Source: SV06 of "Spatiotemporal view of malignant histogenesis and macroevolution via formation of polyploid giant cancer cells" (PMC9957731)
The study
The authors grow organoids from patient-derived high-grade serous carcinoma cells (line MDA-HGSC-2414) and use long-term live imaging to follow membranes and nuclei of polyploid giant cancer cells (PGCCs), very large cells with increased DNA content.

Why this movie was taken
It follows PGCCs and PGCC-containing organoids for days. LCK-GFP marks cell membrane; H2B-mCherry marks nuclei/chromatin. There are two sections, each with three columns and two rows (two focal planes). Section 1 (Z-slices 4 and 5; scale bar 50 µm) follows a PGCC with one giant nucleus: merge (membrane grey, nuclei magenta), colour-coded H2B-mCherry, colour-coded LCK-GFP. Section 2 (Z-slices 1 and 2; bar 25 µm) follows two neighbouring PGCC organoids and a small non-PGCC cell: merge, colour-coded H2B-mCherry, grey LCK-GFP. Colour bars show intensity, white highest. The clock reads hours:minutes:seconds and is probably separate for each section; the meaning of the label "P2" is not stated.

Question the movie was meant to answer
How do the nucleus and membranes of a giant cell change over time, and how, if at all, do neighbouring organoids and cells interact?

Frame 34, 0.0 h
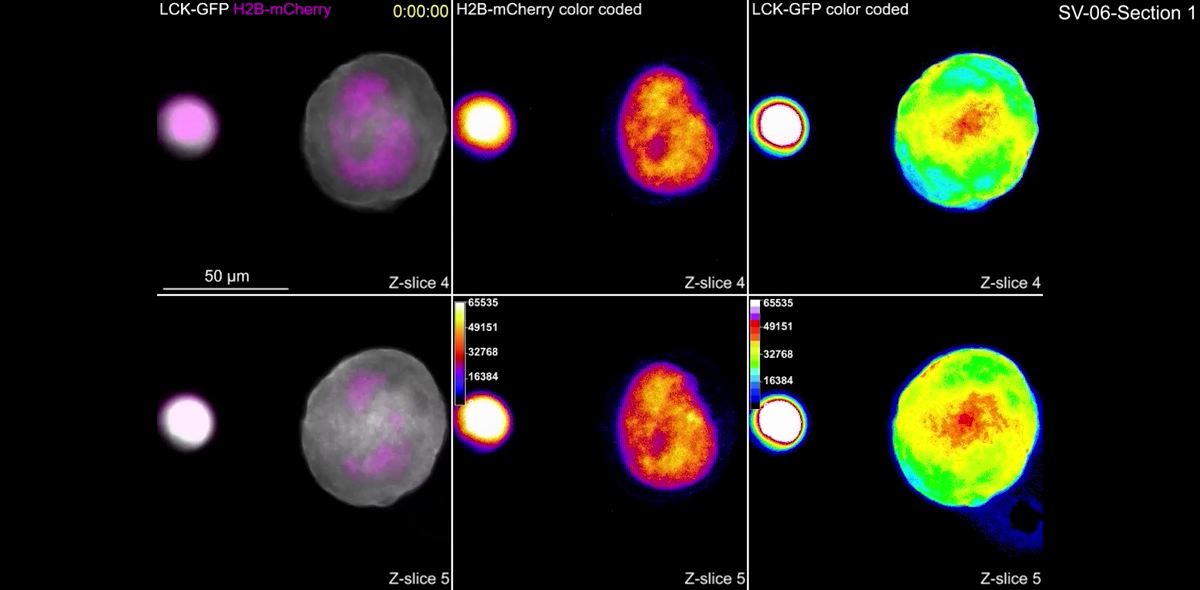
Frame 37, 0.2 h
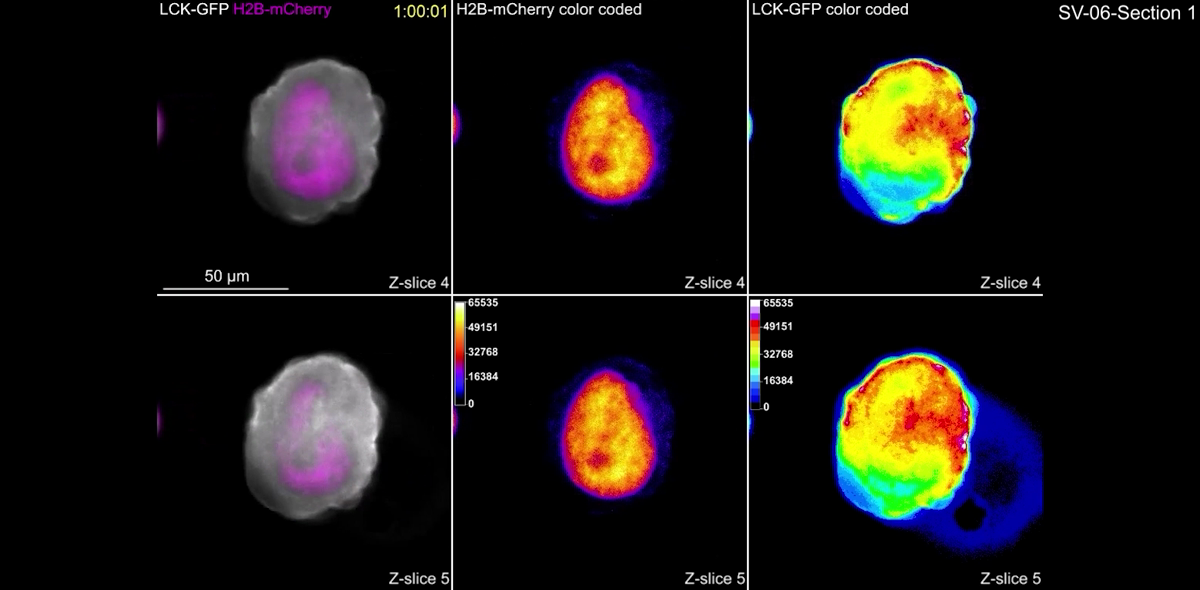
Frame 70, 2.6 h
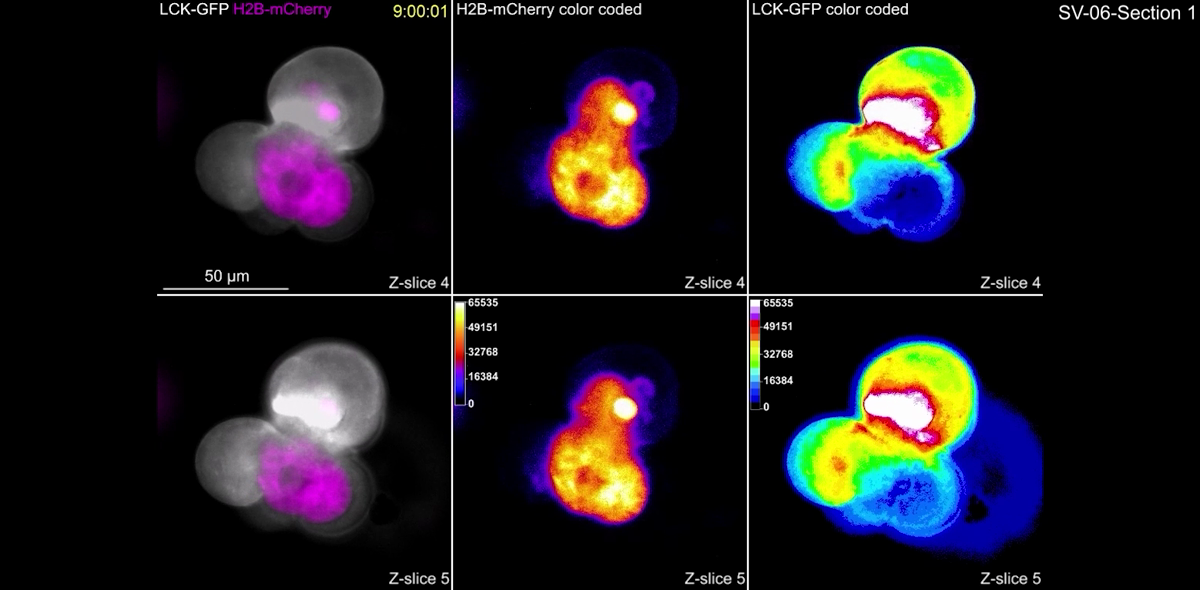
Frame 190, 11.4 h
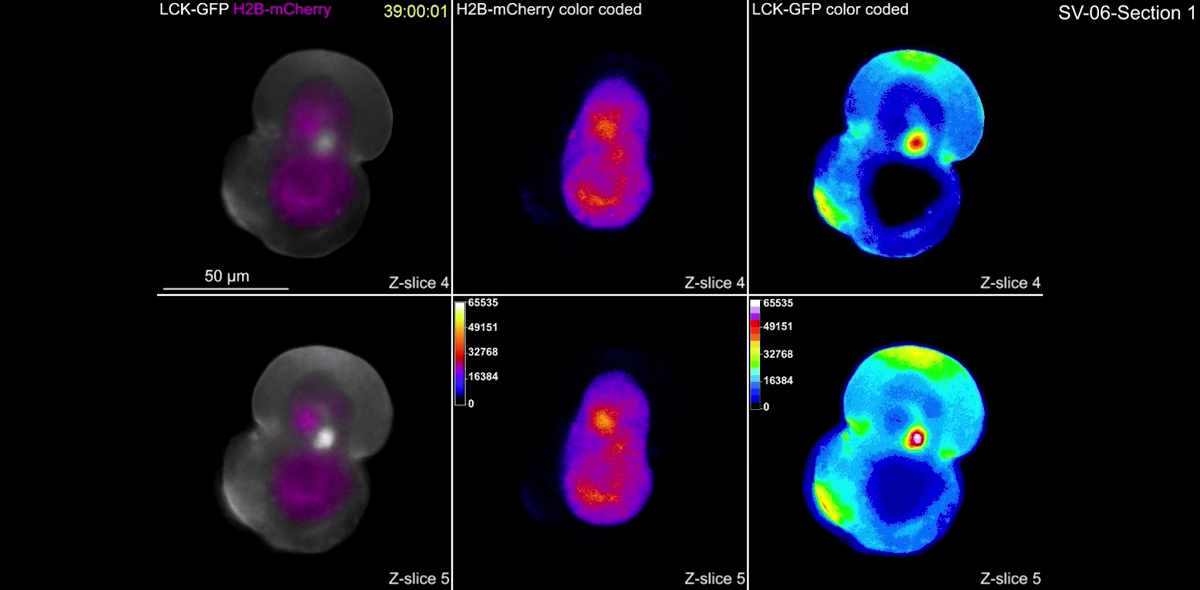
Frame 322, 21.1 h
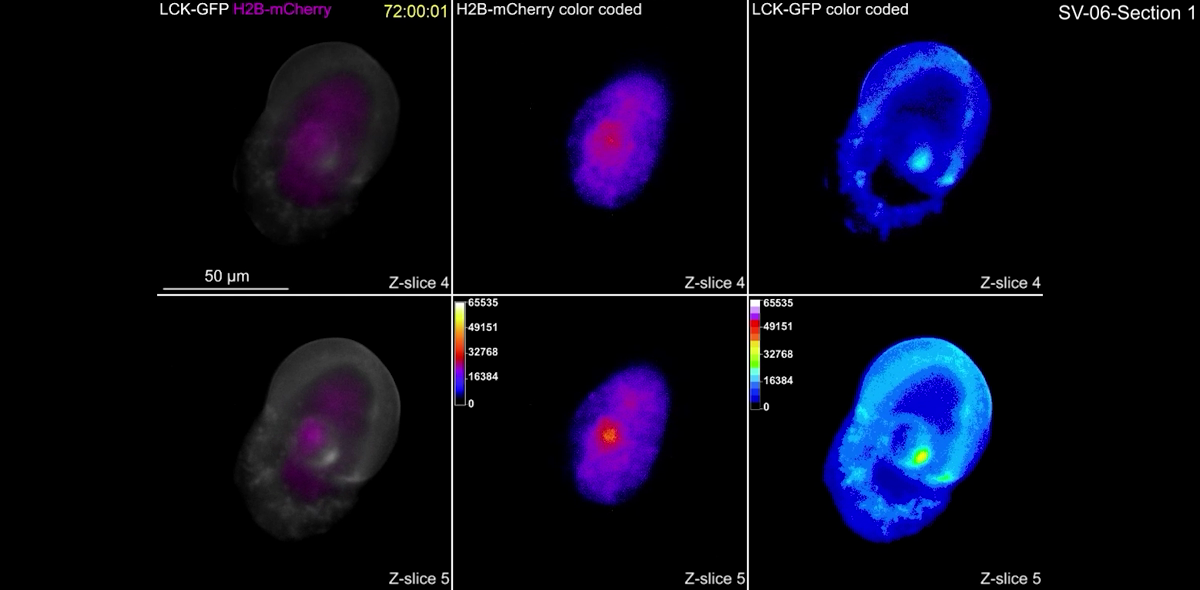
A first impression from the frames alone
A giant interphase nucleus nearly splits through a waist, then re-expands into one body without visible mitosis. Seen: the nucleus becomes an hourglass by about 8:00. By 15:00-23:00 most chromatin is rounded in one lobe, with a thin neck and knob in the waist. By 30:00 it is one elongated body across both lobes. No condensed chromosomes appear. Known: amitotic nuclear budding is proposed for PGCCs, and soft nuclei can be squeezed by actomyosin. Inference: nuclear constriction may be a reversible mechanical state, so a still image of an 'amitotic' nucleus would not prove division. Alternatives are rotation of a bent nucleus and chromatin moving out of the two planes.

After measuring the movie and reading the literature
A giant nucleus squeezes aside, then spreads back
In the one giant ovarian cancer cell filmed this way, nearly all the visible nuclear signal drained into one half of a dumbbell-shaped cell for about ten hours, then spread back across both halves with no visible mitosis, leaving a small bright knob.

This is one cell and one event, and the tests that would settle it (full-depth imaging, an envelope marker, myosin block) cannot be run on these data.

The giant cell starts round, blebs for several hours and becomes a dumbbell. Its nucleus follows. At 6 h it straddles the waist, with about 45% of the H2B signal above. It then drains downward through a narrowing neck. From 16 to 22 h only 5% remains above, mostly a bright knob at the waist. Then it returns: 9% at 24 h, 37% at 28 h, 46% at 30 h, while nuclear width at the waist grows from under 10 to 37 um. Both planes agree, frames are continuous, and no mitotic figure is seen; a texture measure that rises in mitotic-looking SV03 frames stays low. The observation is confirmed.

The knob does not obviously disappear. A spot in a GFP-dark hole is seen in hourly frames through the re-expansion and later, carrying roughly 0.4-2% of the H2B light, although it is faint at 30-37 h. The authors call this the bud. So nearly all the nucleus came back, while a small body may have separated. Neither 'amitosis reversed' nor 'the nucleus divided' fits fully.

Why it moved is untested. Return coincides with slight waist relaxation and with loss of a saturated LCK-GFP mass in the upper lobe. But the outline waist is about 42 um, far wider than the nuclear neck, and after 35 h waist and neck correlate negatively, so a tight ring at the surface is not supported. Total H2B stays nearly flat during draining, against chromatin leaving view, but tilting in z would also conserve light. A dark hole inside the lower nucleus moves about 9 um and loses contrast, so turning or internal flow is real and rotation remains a serious rival. Both markers fade from about 18 h; the cell may be failing.

The paper uses this cell as its example of nuclear budding. Fig. 5B stops at 23:30; I found no mention of the re-expansion in the text and legends read, and Fig. S7B could not be opened. Completed budding and fission of giant nuclei (PMC5177773), recoverable actomyosin-driven dysmorphia and recoil after pores are known. What is left is a spontaneous drain and return in one PGCC. None of three other movies had a comparable cell; section 2 has a one-way passage. The modest lesson: a still of a pinched giant nucleus does not by itself prove that it divided.

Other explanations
1. Rotation or folding of a bent nucleus in z, about 30%. For: projected area falls about 30% with brightness rising and total nearly flat; two planes nearly identical; the dark hole in the lower nucleus moves about 9 um and loses contrast, so some turning or flow is real. Against: tapering draw-out, knob pinned at the waist, hole stays in the lower part in both planes to about 23 h, return timed with waist relaxation. Not excluded; turning and squeezing may both occur.
2. Authors' reading: budding forms a small fecundity cell. Compatible with the knob (about 60% that a distinct small body persists; its membrane and envelope are unresolved). It does not describe the main nucleus, which keeps nearly all the H2B and re-expands. Not exclusive of the best explanation.
3. Two large nuclei separate then fuse, about 5%. Only about 5% of H2B stays above the waist at 16-22 h.
4. Missed mitosis or chromatin leaving focus, under 5%. 15-min sampling; total nearly flat during draining.
5. Failing cell (qualifies, not exclusive): both signals fade from about 18 h and the lower cytoplasm is patchy later. Bleaching cannot be separated from decline.

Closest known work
PMC9957731 (source; passages read): same cell; reports hot spot, twisting and bud, not the return of the main nucleus.
PMC5177773 (passages read) is the nearest other work: paclitaxel-induced PGCCs with nuclear budding and, in 4% of PGCCs, splitting of the giant nucleus with cytofission. Differs: division completes; no reversal in the passages read.
PMC5527285 (passages read): actomyosin deforms and fragments interphase nuclei; inhibitors restore shape. Same recoverable kind; siRNA-treated HeLa, not spontaneous.
PMC6627020 (passages read): nuclei deform in external pores and recoil.
PMC13378562 (passages read): wrinkled lamina in giant ovarian PGCC nuclei; no reversal in them.
PMC11394378 (passages read): amitosis commentary.
Left as new: one spontaneous, hours-long drain and return in an organoid-cultured PGCC that the paper presents as budding.

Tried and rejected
- Narrowest-row waist detector jumped between lobes; replaced by concavity endpoints with overlay check. Two scripts failed on array size and knob seed.
- Knob connectivity: blur leaves it undecided.
- Rotation test by dark-hole tracking: came out partly against a pure squeeze.
- Tight outer-waist ring as cause: not supported after 35 h.
- Upper-lobe H2B haze as nuclear rupture: not pursued; overlaps saturated GFP, may be bleed-through.
- Section 2 as a repeat: one-way, in merging organoids.

